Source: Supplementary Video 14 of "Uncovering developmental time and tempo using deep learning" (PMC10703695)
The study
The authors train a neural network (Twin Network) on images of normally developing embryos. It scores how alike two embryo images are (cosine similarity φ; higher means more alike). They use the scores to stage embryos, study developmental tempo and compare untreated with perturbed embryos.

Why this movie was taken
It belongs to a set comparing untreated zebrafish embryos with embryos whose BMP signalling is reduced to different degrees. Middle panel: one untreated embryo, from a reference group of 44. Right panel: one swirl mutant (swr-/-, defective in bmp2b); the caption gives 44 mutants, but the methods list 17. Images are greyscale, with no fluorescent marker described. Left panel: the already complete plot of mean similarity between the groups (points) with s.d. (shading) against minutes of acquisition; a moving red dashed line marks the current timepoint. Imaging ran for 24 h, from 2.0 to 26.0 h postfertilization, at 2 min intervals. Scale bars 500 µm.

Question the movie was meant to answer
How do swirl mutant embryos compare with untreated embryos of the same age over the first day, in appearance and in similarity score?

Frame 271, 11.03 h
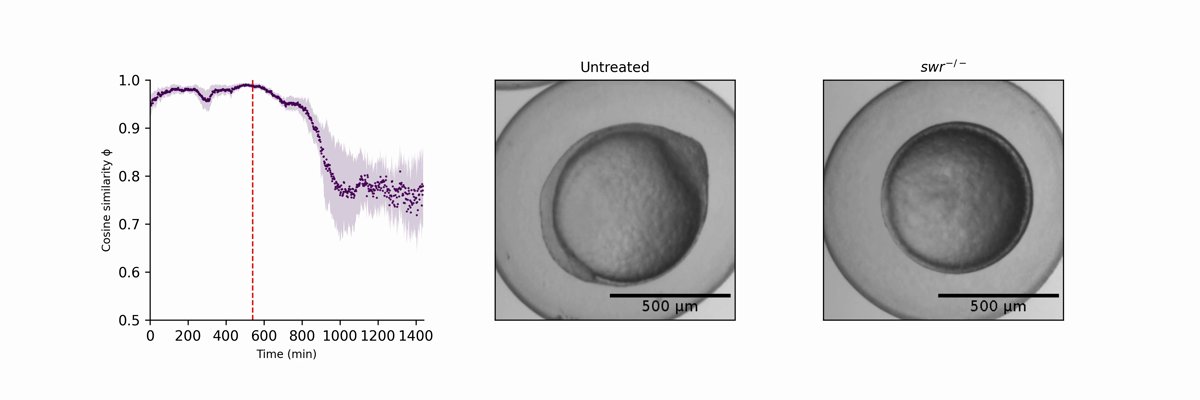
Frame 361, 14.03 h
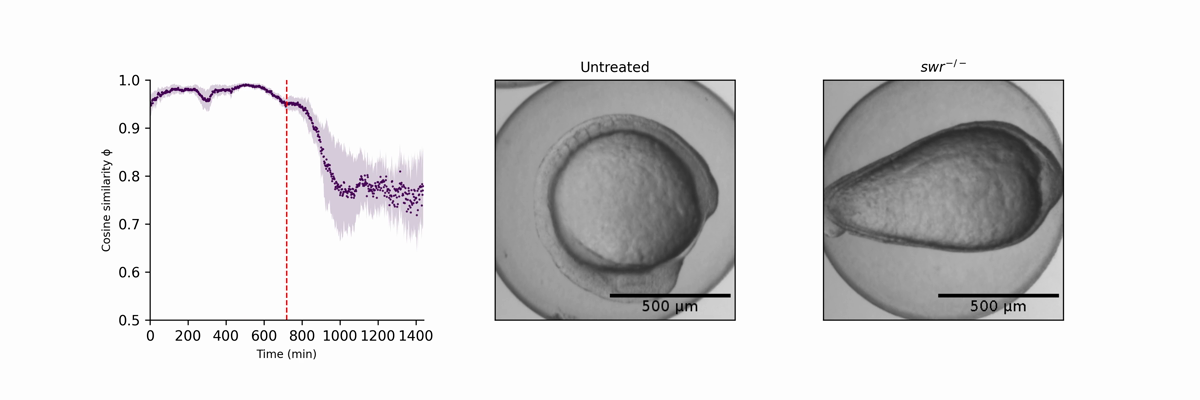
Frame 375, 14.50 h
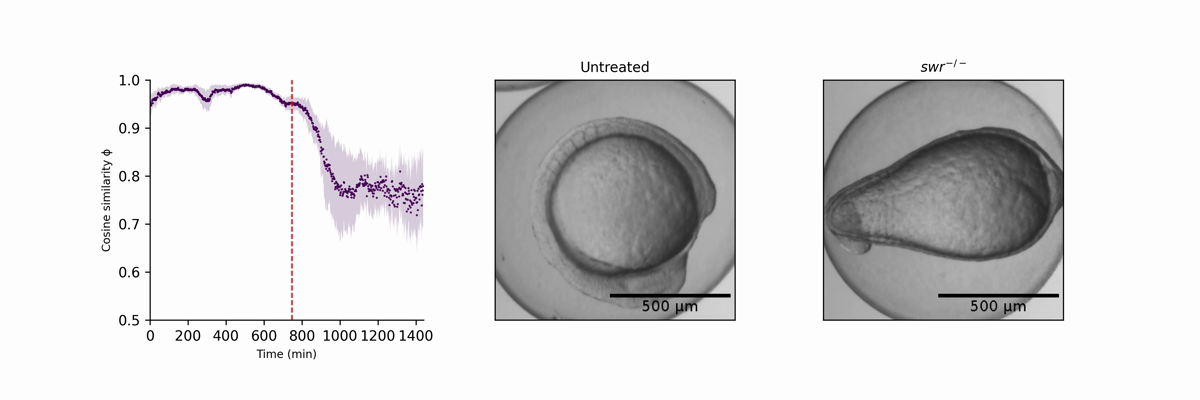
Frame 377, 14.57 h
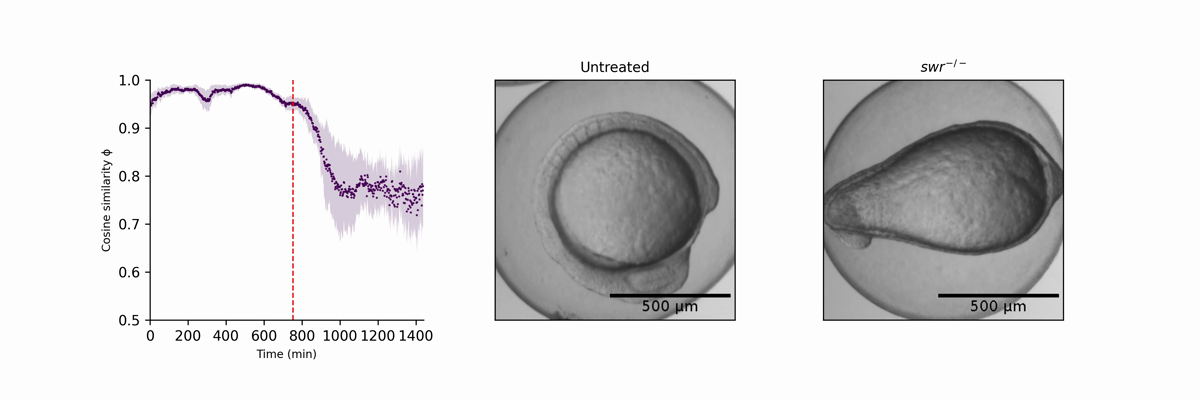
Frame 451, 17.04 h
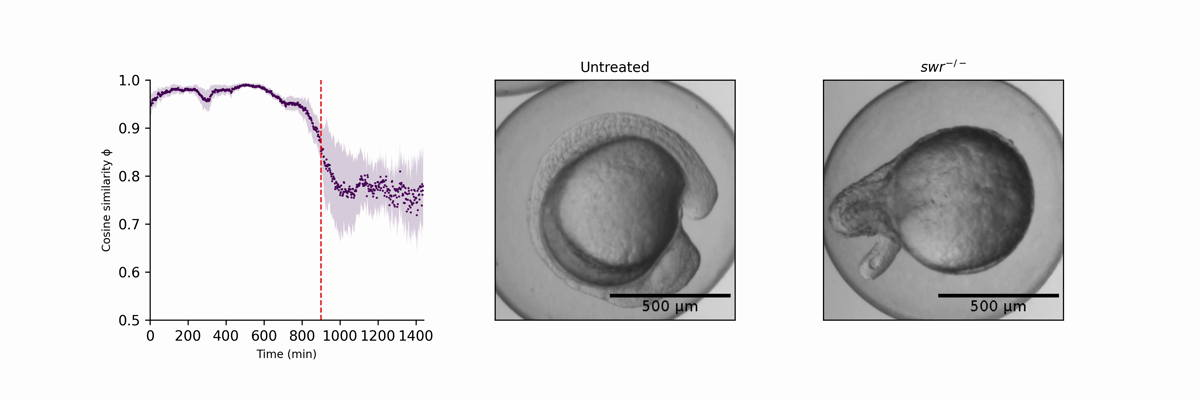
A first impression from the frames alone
Mean similarity stays near 0.95 for hours while the shown mutant is grossly misshapen. The frames show an egg, then a teardrop of about 1 mm, from 11.6 to 15 h, beside a round untreated embryo with somites. Yet the mean falls only from 0.99 to about 0.95, holds there to roughly 800 min, and then drops to about 0.77 by 1,000 min. The s.d. is also narrow on the plateau, which argues against a mix of deformed and normal-looking mutants. The inference is that the network weights outline and aspect ratio weakly and reacts to something that changes later, such as body lifting off the yolk, or eye and tail texture. The steep drop also coincides with the untreated embryo freeing its tail and forming a yolk extension. It may therefore report what normal embryos gain as much as what mutants do.

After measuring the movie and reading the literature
Similarity score drops after the mutant's strangest shape
In four of four movies of strongly BMP-deficient zebrafish, a network's average similarity to normal embryos stayed near 0.96 while the embryo shown was most stretched and fell most as it became rounder; but normal embryos of that age score about 0.99 with almost no spread, so even the small early dip already marks the mutants as abnormal.

What could not be tested comes first: I had no network, per-embryo scores or saliency maps, so which image features move the score is inference.

The mutant lacks working bmp2b. Such dorsalised embryos constrict the yolk into a teardrop (general knowledge; images agree). The outline's aspect ratio rises from 1.07 at frame 281 to about 1.96 at 704 min, then falls to a median of 1.5 over 800-1,000 min. Peak values are approximate because the embryo runs out of the crop.

The group mean score is 0.953 at 700 min, 0.943 at 800, 0.863 at 900 and 0.772 at 1,000. So the big fall comes as the shown mutant rounds up. The same order appears in 4 of 4 severe BMP-loss movies, one embryo each; the correlation is weaker in C4 (+0.62), where outlines are poorly segmented. A milder C2 embryo is also pear-shaped, yet its group never collapses.

The claim that the network barely reacts needs correcting. Untreated embryos score about 0.99 at this age with hardly any spread, widening only later. The paper's test is significant from about 600 min and near its floor by about 700. I calculated that floor as log10 p -9.0 for 17 mutants against 44 controls, and -15.5 for 44 against 44; the plotted floors, about -8.5 and -15, match. So the ranks are nearly separated on the plateau, and the panel was probably made with 17 mutants and a log10 axis, though labelled 44 and ln. At 700 min the narrow spread also implies that at least about 92% of mutants are shifted and none is below 0.89-0.91; by 800 min this is weaker.

Measurements against a simple 'outline is ignored' story: the mean falls from 0.985 to 0.953 just as the mutant stretches, and equal or deeper dips occur at 300 min in C5 and C4 without stretching. Mutants also lack normal head and somite layout by then, so shape and structure are confounded.

My inference is that a network trained on normal embryos of different ages penalises elongation modestly and missing tail, head and yolk extension more. Untreated embryos fall only to about 0.955 at 1,000 min, so normal diversification is a minor share. Lysis contributes late in -BMP.

The curve is in Extended Data Fig. 6a; the outline comparison is not in the parts I read. The nearest opened paper is the source itself. The lesson is modest: read this score against same-age controls.

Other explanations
1. The network hardly uses outline at all; the early dip comes from missing somites or head (about 17%). For: small raw fall at aspect ratio near 1.9. Against: the dip begins with elongation. Not separable here.
2. Averaging, reference or cropping effect, e.g. median over references, or the crop truncating the teardrop (about 13%). The median is stated in Methods and cropping is visible. Against: it would also apply when the score falls. Resizing before scoring was not established.
3. Late fall mainly tissue breakdown (about 7%). For: the -BMP representative disintegrates between frames 471 and 501, about 940-1,000 min, and group spread grows then. Against: the mean had already reached 0.77 at 950 min, and 3 of 4 severe representatives (swr, C5, C4) are intact then.
4. Mixture of round and deformed mutants at the plateau (about 3%). Against: the s.d. bound at 700 min, and the teardrop in 4 of 4 severe representatives; but representatives may be selected, and the bound weakens by 800 min.

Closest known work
Nearest opened: PMC10703695 (source): same curves, same significance from about 600 min, same late broadening in normal embryos. What is left as new is only the measured comparison with outline and the reading of the p floor. PMC10250202 (EmbryoNet; opened, keyword passages only): source of the drug-treated image data, supervised classes including BMP severity C3-C5; the passages do not discuss outline weighting. Not opened, search abstracts only, so leads and not tests: PMC6306249 (deep networks do not classify by global object shape; everyday objects), PMC10602791 (KimmelNet, staging and delay).

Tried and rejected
First digitisation used a wrong axis origin and was discarded for a check. C2 mean points were too pale to digitise (NaN), so its curve was read from ED Fig. 6e. Segmentation fails for -BMP after lysis and is border-clipped near the peak; the exact Mann-Whitney floors (log10 -14.7 and -25.4) do not fit the plotted floors, only the normal approximation does. Rejected: that the plateau is a missed phenotype (p near floor), and that the network is blind to shape (dip coincides with elongation).

